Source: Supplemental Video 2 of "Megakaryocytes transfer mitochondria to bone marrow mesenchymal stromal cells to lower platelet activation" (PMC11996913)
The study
The authors coculture megakaryocytes (MKs, the cells that make platelets) with mesenchymal stem/stromal cells (MSCs), and ask whether mitochondria pass between the two cell types and what this means for platelet activation, in healthy and sickle cell disease conditions.

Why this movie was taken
To follow the mitochondria of an MK in live coculture. Mouse MKs from PhAM-floxed;E2a-cre mice carry mitochondria-targeted Dendra2, green until UV laser light converts it to red; the MSCs are from C57BL/6 mice without this label. Mitochondria within an MK were photoconverted with the UV laser. The legend says yellow circles from Imaris spot detection mark tracked mitochondria. Single-panel confocal view, one image every 30 s; the printed clock runs from 0:00:00 to 0:16:00 (the legend states 40 intervals). Scale bar 5 µm. Neither labels nor legend say which body in the frame is the MK or the MSC, or explain the diffuse red signal in the large cell.

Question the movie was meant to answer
Where are the labelled MK mitochondria over time, and do any move between the MK and an MSC?

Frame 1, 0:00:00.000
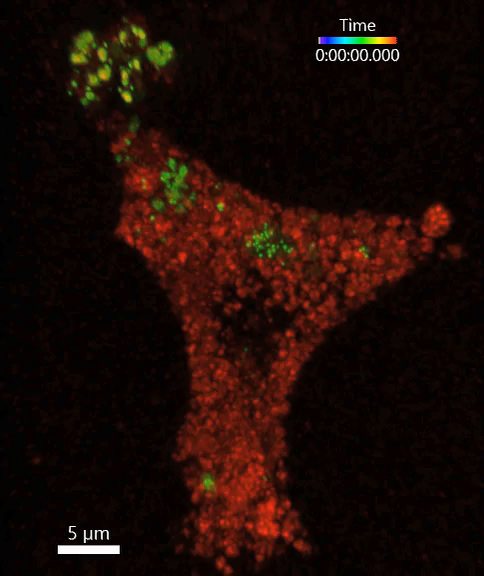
Megakaryocytes are large, polyploid marrow cells that stock the platelets they shed with organelles, including mitochondria; stromal cells share their niche. In other systems, mitochondria pass between cells through tunnelling nanotubes, within vesicles or by engulfment. Here only megakaryocytes carry the Dendra2 gene, so genuine Dendra2 inside an MSC would have come from a megakaryocyte. Photoconversion is irreversible and marks a chosen set of mitochondria to follow.

At the start, a compact body about 8 µm across holds discrete, rounded mitochondria in which unconverted Dendra2 overlaps with signal in the converted channel. Slight conversion by the imaging light is possible, since 488 nm excitation can convert Dendra2 (PMC4585026), and autofluorescence would look the same. The body adjoins the tip of a spread, three-armed cell. Its spots on that side are mostly unconverted, and a few unconverted puncta lie along the narrow junction. More unconverted clusters already lie within the large cell's outline, in the adjoining arm, near its centre and toward its far end, so their presence cannot be counted as transfer during this movie.

The spread shape suggests an MSC, and the compact body may be an MK or part of one, though it is small for a mature MK. The large cell's granular signal in the converted channel leaves this open: it could be converted mitochondria or autofluorescence. One view also cannot separate mitochondria inside the cell from those lying above or below it.

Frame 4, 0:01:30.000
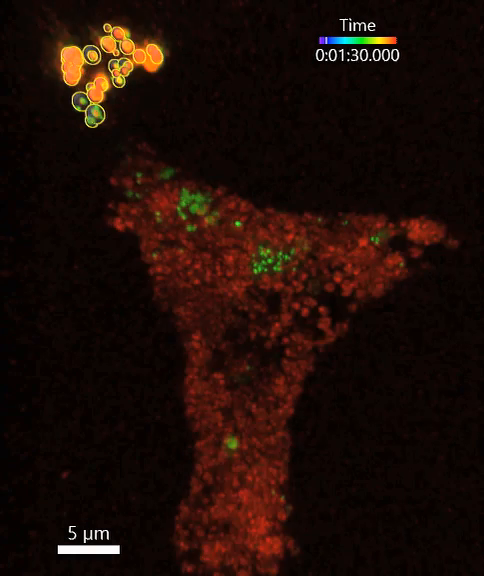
The compact body's mitochondria have now been photoconverted in place: between 1:00 and 1:30 their converted Dendra2 rises sharply, incompletely in some of the spots nearest the large cell. UV cleaves the Dendra2 backbone, so this is a change of label, not of mitochondrial number or activity. A much slower rise before the pulse fits slight conversion by the imaging light. Since an MK was targeted, the compact body is probably that MK or a piece of it.

The large cell is pulling its arm away, and it began before the pulse. An unconverted body at the arm tip retreats steadily at about 3.3 µm/min, nearly 5 µm in all, and the junction puncta go with it, suggesting they belong to the large cell. This opens a gap of about 2–3 µm to the compact body. The UV pulse therefore did not start the retraction. The megakaryocyte spots nearest the tip lag, shifting less than 2 µm the same way.

The large cell's clusters stay unconverted and its diffuse signal declines slightly instead of jumping, so that signal does not come from this pulse; autofluorescence is plausible. Its far cluster shifts about 3 µm toward the cell centre, mostly within 30 s, a speed compatible with motor-driven transport, though focus change could contribute. No converted mitochondrion visibly crosses the gap.

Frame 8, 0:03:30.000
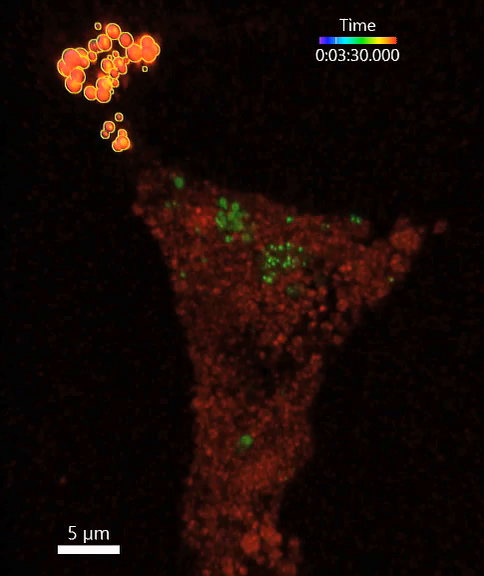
A small group of converted mitochondria is separating from the main megakaryocyte group and moving toward the large cell. Photoconversion in the nearest spots is complete by 2:00. Those mitochondria then shift together by about 3 µm, mostly after 2:30, and open a clear gap behind them while the rest stay in place and rearrange.

At roughly 1–2 µm/min, this is much slower than typical motor-driven runs. The large cell's arm tip retracts in the same direction, and the near unconverted cluster travels with it by about 3 µm. The subset is therefore probably being pulled by an adhesion or tether to the retracting arm, although the megakaryocyte extending a process would look similar. Dendra2 shows no membrane, so a stretched process and a detached fragment cannot be told apart.

The converted subset remains outside the large cell's visible edge, about 2 µm away. The clusters inside stay unconverted, so this is approach, not transfer.

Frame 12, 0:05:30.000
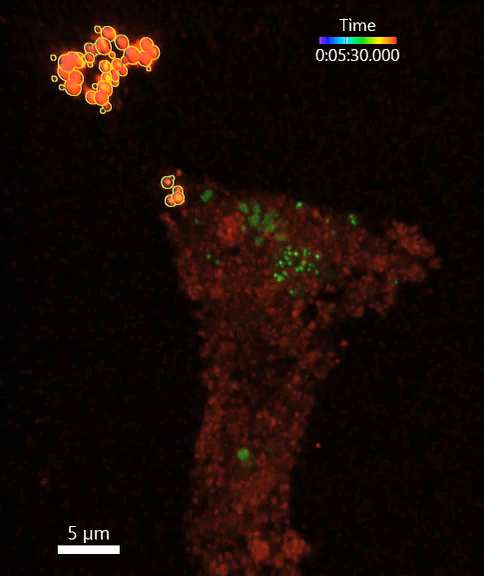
The small group of converted mitochondria has now reached the large cell, touching the faint front of its arm tip from about 4:30 and lying beside the tip's brighter granules by 5:30. The group covers about 6.5 µm in two minutes, keeps its tight grouping, and leaves the main megakaryocyte population behind across a wide gap.

This refines my previous note: simple towing by the retracting arm is not enough. The nearest unconverted body moves only 2–3 µm, so the separation between them falls from about 6 to 3 µm, mostly by 5:00. After that they shift in the same direction, suggesting mechanical coupling. About 3 µm/min remains slow for microtubule motors but equals the rate at which the arm tip itself drew back at the start. It would fit elastic or actin-driven shortening of a tether or of an unlabelled protrusion reeling in a megakaryocyte fragment. Alternatively, the mitochondria already sat on or in a thin extension of the large cell that is now recoiling; a faint, granule-poor veil of the large cell's signal spans the last gap to the group by about 4:00 and gives this some support.

Dendra2 cannot show whether the group lies on, beneath or inside the large cell's membrane, so contact is likely but uptake is not established.

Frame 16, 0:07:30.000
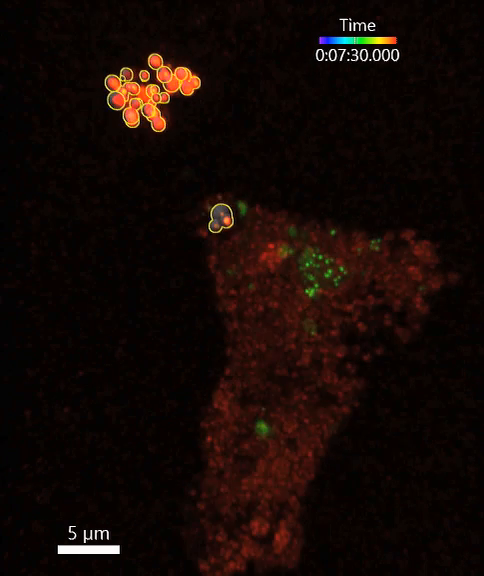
The large cell is contracting, and the main megakaryocyte group now follows its retracting tip instead of staying behind. Between 6:00 and 6:30 the long arm deforms first: one flank bulges outward by about 2 µm while the far unconverted cluster jumps about 2 µm toward the cell centre, as uneven cortical contraction would do. The small converted group moves on with the tip, stretching its gap from the main group from about 12 to 13 µm. After 6:30 the main group moves about 4 µm the same way within a minute, and the gap falls back. A taut tether would explain that lag and catch-up and would make full detachment less likely, but independent megakaryocyte migration remains possible. Drift may contribute, but the large cell's parts move unequally.

The large unconverted cluster in the adjoining arm fades almost completely between 6:00 and 7:30, while the finer cluster beside it stays bright. The contracting arm has probably carried it out of the focal plane, so its loss is not evidence of breakdown or conversion.

The small group now overlaps the large cell's faint tip granules, about 2 µm from the nearest unconverted body. Tracking circles cover its mitochondria, so neither their brightness nor their size can be judged here. Overlap is clearer, but uptake is still unproven.

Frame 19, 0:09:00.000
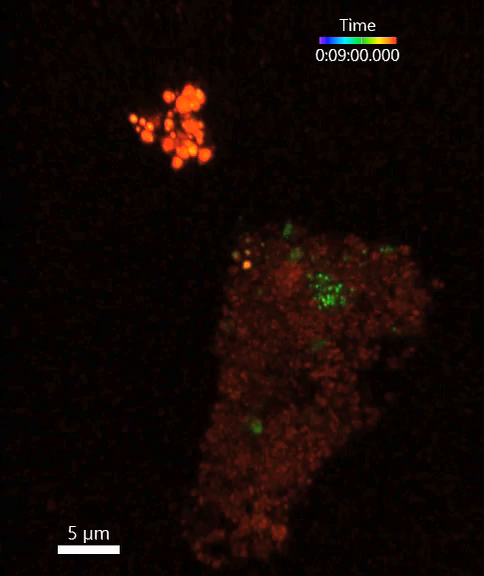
The large cell keeps drawing in its upper arm, and the small converted group moves with it, ending just inside the cell's visible side edge. The foot of the long arm also pulls up into view by 8:30, so the cell is shortening at both ends. The group's brightest mitochondrion shifts about 4 µm, fastest after 8:00, while the lower unconverted cluster hardly moves, so drift alone cannot explain this.

The coupling I suggested earlier now looks weaker: after 8:00 the nearest unconverted body follows the front edge, and its distance from the converted group grows from about 1.6 to over 4 µm. The two are probably held by different structures, with the converted group carried by cortical flow or still in its own membrane compartment.

The main megakaryocyte group follows steadily by almost 4 µm and rearranges, roughly preserving the 12 µm gap; a tether remains plausible, but none is visible.

One mitochondrion of the small group is brightly converted beside dimmer neighbours, so its label is still strong at the cell's edge. Position within the outline strengthens association, but cannot distinguish surface attachment from uptake.

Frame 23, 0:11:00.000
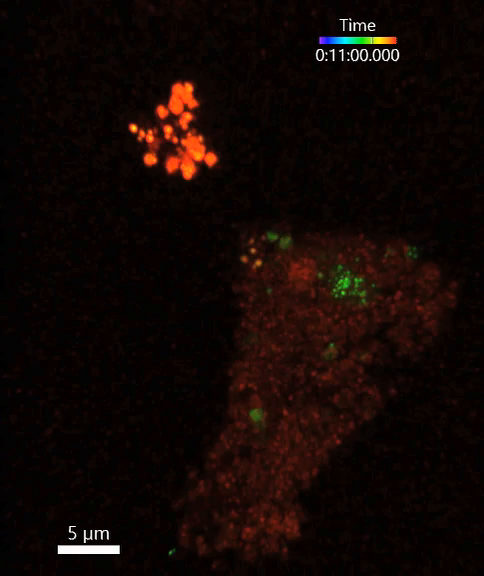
The small converted group stays lodged at the large cell's upper corner while that cell reshapes around it. Its members shift less than 1 µm overall and come no closer to the large central unconverted cluster, so there is no sign of transport deeper inside.

Between 10:30 and 11:00 the large cell's near flank, which had bulged outward, draws in by about 2 µm, and the central cluster moves 1–2 µm away from it. The unconverted bodies at the front edge move the opposite way, toward the converted group, which rules out simple drift. Uneven cortical contraction or local transport could explain this. Separation between the two sets narrows from about 4 to 2.5 µm, so the widening I stressed earlier was temporary and says little about what holds each.

The main megakaryocyte group rearranges internally but stops following, with its gap still near 12 µm. The small group's four visible spots become more similar in brightness, perhaps through focus change or bleaching. Persistent association is supported; uptake is not shown.

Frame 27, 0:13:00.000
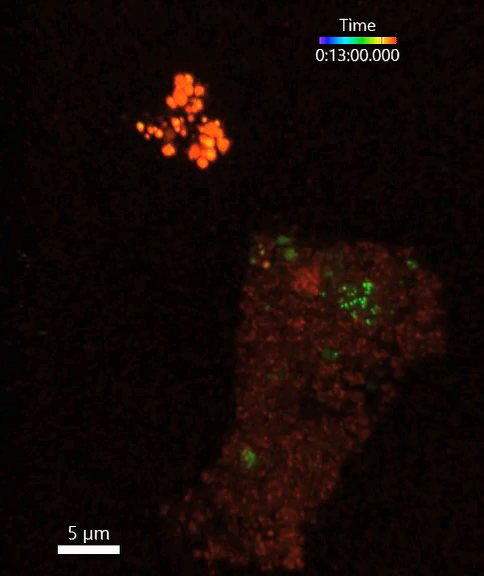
The small converted group holds its place at the large cell's corner while the rest of that cell redistributes. The group shifts about 0.7 µm, stays about 2 µm from the neighbouring unconverted bodies and gets no closer to the central cluster, so nothing suggests transport inward.

In the large cell's lower part, the unconverted cluster travels about 3.4 µm toward the foot, fastest between 12:00 and 12:30, while a cluster nearer the middle barely moves. The foot also edges outward and the far upper flank draws in by about 1 µm, so cytoplasmic flow, probably driven by uneven contraction, fits at least as well as motor transport.

The main megakaryocyte group opens a gap between its upper and lower clumps and moves about 1 µm, not toward the large cell, so I see no sign of continued pulling on a taut tether.

The small group's converted signal weakens by about a quarter, and one spot loses nearly half of it while its unconverted signal holds. Dendra2 does not revert, and leaving the focal plane should dim both forms, so bleaching of the converted form or overlap with an unconverted neighbour is likelier for that spot. Uptake remains unproven.

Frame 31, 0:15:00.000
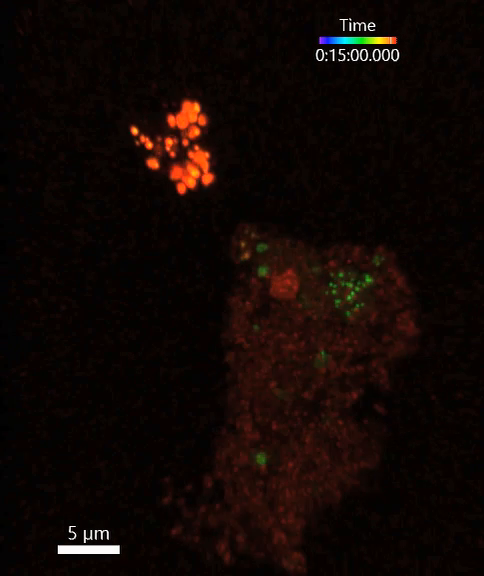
The megakaryocyte's main mitochondrial group and the large cell are converging again. The main group moves about 2 µm, mostly toward the large cell, steadily from 13:00. The small converted group moves about 1.5 µm outward, mostly after 14:00, as the large cell's corner extends, narrowing their center-to-center distance from about 12.5 to 10 µm. Their opposing directions exclude simple drift. This reopens the tether possibility I played down, although independent migration and protrusion fit equally well.

Contraction remains uneven: the large cell's far upper flank draws in about 2 µm while its lower flank bulges, as cytoplasm displaced by cortical tension would do.

The neighbouring unconverted bodies keep close to the small group but spread apart, suggesting a shared mobile corner rather than rigid attachment. Deeper in, a diffuse body about 2 µm wide becomes rounder in outline without growing. It was already present, 4 µm from the small group, so nothing links it to them; an autofluorescent vacuole or a focus change is likelier. The small group moves outward rather than inward, so uptake remains unproven.

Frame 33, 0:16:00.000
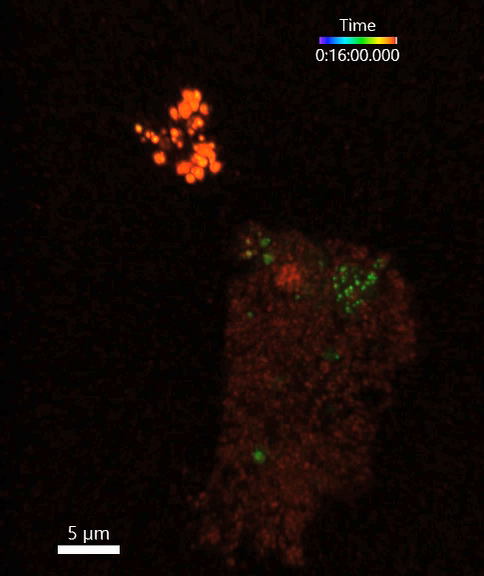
The megakaryocyte's main mitochondrial group and the large cell stop converging and part again. Their gap narrows to about 9 µm by 15:30, as the corner carrying the small converted group pushes outward, then widens to about 10.5 µm by 16:00 as that group falls back and the main group moves away. This reversal fits fluctuating protrusion and independent migration better than a shortening tether, although a slack one could remain.

The large cell's foot retracts by about 1.5 µm, while a smooth, granule-poor bulge becomes clearer beside the corner. Local contraction may be pushing cytoplasm into a bleb there, but a change of focal plane could also expose it. The diffuse body keeps its size and rounded outline beside this bulge, so nothing suggests that it is taking in or releasing mitochondria.

The small group ends at the corner, about 1.5 µm from unconverted bodies, with none visibly moving deeper. The movie therefore shows converted megakaryocyte mitochondria separating from their main population and staying with the large cell, probably an MSC. Without a membrane label, it neither shows nor excludes that they crossed that cell's membrane.

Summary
Megakaryocytes (MKs) are rich in mitochondria, and in other systems cells pass mitochondria through nanotubes, in vesicles or by engulfment. Here Dendra2 conversion marks one MK population so that it can be followed. Between 1:00 and 1:30 most mitochondria in the compact body, probably the MK or a piece of it, were converted; the last spots followed by 2:00. The neighbouring large cell, probably an MSC, already contained unconverted clusters, which did not convert, although the largest faded from view by 7:30. Its diffuse signal never jumped and fell smoothly by about half, as bleaching autofluorescence would.

The large cell was already drawing back its arm at about 3.3 µm/min before the pulse. A small converted group then left the main MK population, mostly after 2:30, reached the arm's faint tip by about 4:30, overlapped its granules by 7:30 and lay inside its outline by 9:00. While approaching, it moved faster than the arm's clusters, so a tether or a recoiling thin process is likely; a faint veil at the tip supports the latter. The main group followed partway. Until 16:00 the small group stayed at the corner, moving with it and going no deeper, while the large cell contracted unevenly.

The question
Partly answered. The movie shows where the converted mitochondria go. Most stay in the compact body, and a small group separates (3:30), reaches the large cell (about 4:30) and remains within its outline at one corner (9:00 to 16:00). That is directional movement toward, and lasting association with, the probable MSC, which the authors' legend reads as transfer from MK to MSC. No frame shows passage through a membrane or movement deeper into the cell. A single view without a membrane marker cannot separate uptake from attachment to the surface, or from a surviving MK process. The unconverted clusters, present at 0:00, could reflect earlier transfer if they are Dendra2, but they are not evidence of transfer during this movie. No return movement to the compact body is visible.

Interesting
1. One unconverted cluster of many tiny puncta stays together as the large cell reshapes, loosening slightly by 16:00. It could be an engulfed MK fragment held in one compartment. Confidence is low, because autofluorescence is possible. Test with spectral imaging, MSC-only controls, LAMP1 and outer mitochondrial membrane labels, and electron microscopy.

2. The small converted group moves as a unit at about 3 µm/min, too slow for typical motor-driven runs but equal to the arm tip's own retraction before the pulse. The group may therefore be carried passively, as a membrane-bound fragment or in a recoiling process. The coordinated movement is clear; the mechanism is a guess. In the paper's first movie, a thin process carrying labelled mitochondria joins two cells, so such bridges do occur in this coculture. Test with different membrane dyes on MK and MSC, volumetric imaging, and inhibition of actin or myosin II, or laser cutting of any tether.

3. The large cell draws in its arm and reshapes throughout, starting in the first 30 s, before the UV pulse. The pulse therefore did not trigger the retraction, though it could have added to the later contraction. Normal motility, a response to contact, or stress from the imaging light all remain possible. Test with coculture without UV, UV on MSCs alone, UV on cell-free areas, and lower imaging power.

